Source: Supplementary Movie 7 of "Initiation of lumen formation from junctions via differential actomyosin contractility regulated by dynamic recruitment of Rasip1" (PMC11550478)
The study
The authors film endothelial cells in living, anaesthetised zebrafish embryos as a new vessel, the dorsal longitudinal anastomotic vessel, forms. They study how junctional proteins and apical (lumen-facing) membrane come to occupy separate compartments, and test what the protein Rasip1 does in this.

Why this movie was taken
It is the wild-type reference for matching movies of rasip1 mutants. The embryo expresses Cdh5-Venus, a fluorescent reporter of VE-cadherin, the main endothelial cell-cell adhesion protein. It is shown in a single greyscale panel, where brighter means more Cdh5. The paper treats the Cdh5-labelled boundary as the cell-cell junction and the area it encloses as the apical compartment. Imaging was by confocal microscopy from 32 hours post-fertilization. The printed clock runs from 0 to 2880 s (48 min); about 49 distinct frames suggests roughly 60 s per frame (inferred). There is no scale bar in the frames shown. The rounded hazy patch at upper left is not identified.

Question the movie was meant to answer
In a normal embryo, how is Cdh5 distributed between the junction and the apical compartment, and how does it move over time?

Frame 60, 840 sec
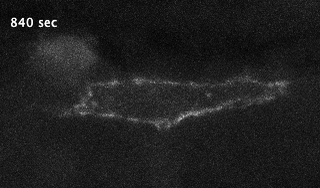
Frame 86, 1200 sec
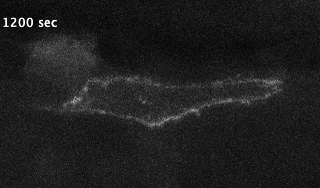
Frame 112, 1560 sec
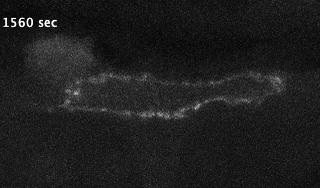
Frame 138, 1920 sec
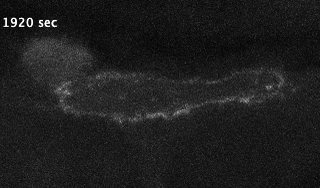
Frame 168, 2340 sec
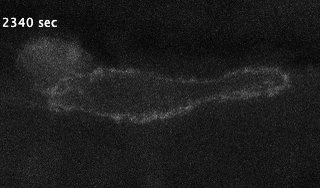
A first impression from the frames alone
A sideways junctional bulge recurs three times near the probable sprout connection, alternating diffuse and condensed Cdh5. Seen: the lower junction kinks, splits into an inner line and outer loop (720-840 s), fills with diffuse Cdh5, then retreats as it sharpens into a V (1080-1200 s) and flattens by about 1560 s. Further episodes start near 2040 s and 2460 s, the second shifted toward the blunt end. Known: junction-based lamellipodia in this vessel mostly point along the vessel axis and move the junction forward. Inference: this sideways, largely reversible cycle may be a failed or oscillatory protrusion, pulling by the sprout, or a multicellular vertex where a stalk cell meets the ring. The background explains neither the direction nor the recurrence.

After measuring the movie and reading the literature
Junction ring bulges repeatedly beside the probable sprout
In one normal embryo, the ring of adhesion protein around a new vessel's lumen bulged four times on the side facing a probable sprout, once with a clear fuzzy-to-sharp-to-flat sequence, but equally large bumps occurred elsewhere on the ring, so this looks like ordinary junction movement.

The claim that the ring bulges specifically at the sprout did not survive its control. A young vessel lumen in the zebrafish back is outlined by a ring of VE-cadherin, and the lower edge of this wild-type ring does move. At 13-14 minutes it splits into an inner line and a small outer loop, which fills with granular signal, becomes a V at 19-20 minutes and is nearly flat by 22. That sequence persists over many independent one-minute images.

I traced the edge and followed the faint column that probably marks the sprout. Four bulges peak at 4-7, 15-20, 35-37 and 45-48 minutes, at 7.5, 9.4, 10.0 and 8.3 px; three of four lie within about 8 px of the column, and the 35-minute one lies 13-15 px away. The full fuzzy-to-sharp sequence is clear in only one of four. Bumps of at least 7.5 px occur in 11 of 49 frames near the column, but also in 9 of 49 on the lower edge further right, reaching 10.6 px, and in 1 of 49 on the upper edge. So recurrence is seen; a preference for the sprout is not shown.

Other movies give shape matches by eye only. A corner points into a sprout in three of four viewed, Movies 1, 15 and the rasip1 mutant Movie 9; the repeated cycle was shown in none, and an automatic trace failed.

The best explanation, an inference, is ordinary junction protrusion and contraction. Junction-based lamellipodia in this vessel spread VE-cadherin, then form a new front junction, lasting about 6 minutes. Tip-tip and tip-stalk rings show oscillating expansion and myosin-driven constriction that straightens junctions. If this ring lies over a sprout, "sideways" is along the sprout's own axis. Cause is untested: there is no actin, myosin, membrane or depth information, and tilted membrane passing through focus could mimic the loop.

The source paper uses this movie in Fig. 4A for a moving dot. Fig. 4D, probably the same ring, plots the lower point at 12-18 minutes and inward movement there at 18-24, unremarked. The text describes outward lateral movement and transient junctional clustering. I did not view Figs 1-3, 7-9 or most supplementary pages.

Verdict: real edge movement in one ring, partly misplaced by the first reader, and a new case of known ring dynamics. What remains new is only the location, and that is unproven.

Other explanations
1. Tilt or movement through focus of membrane at a sprout mouth (about 25%). For: 2D movie; a double line with granular filling is what membrane seen en face would give; late bulges are dim. Against: the change is local while neighbouring edge stays sharp at 13-20 min. Not excluded.
2. Passive pulling by the sprout or stalk cell (about 10%). For: place and V shape. Against: the fuzzy loop precedes the V; one of four bulges is off the column.
3. Multicellular vertex (about 5%). For: junction tails below a ring in Movie 15. Against: no persistent line leads down the column here; only a bright object at the bottom edge after about 42 min.
4. Noise, drift, bleaching or splicing as the cause of the 13-22 min bulge (<2%): it persists over many independent frames and drift is shared.

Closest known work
Nearest, opened: PMC11564304 (same group, same vessel). Tip-tip and tip-stalk rings alternate expansion and constriction; pulsed local myosin constrictions at various ring sites straighten zigzag junctions. Same: recurrent local deformation and straightening in wild type. Left as new: only the place, the sprout-facing side of one ring, which the control bumps do not show to be preferred.
Opened: PMC6119192. Junction-based lamellipodia: diffuse VE-cadherin, a new front junction, merger; median duration 6 min; along the vessel axis. Same: sequence and approximate duration of the 15-20 min bulge. Differs: here across the main vessel axis, though probably along the sprout axis.
Abstract openings only, not opened: PMC8380458 (rasip1 loss destabilises tricellular junctions), PMC5814147 and PMC7815704 (junction-associated intermittent lamellipodia).

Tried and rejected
First contour trace jumped between edges; replaced by a seeded trace. Its upper edge failed after about 27 min and was redone in a check, but that redone trace was not overlaid for checking. The threshold-based outer edge was noisy at the left border and sometimes placed the deepest point elsewhere, so ridge depth was used. Movie 15 automated trace failed. A period and a preference for the column could not be established. Drift, bleaching and repeated frames were rejected as causes.

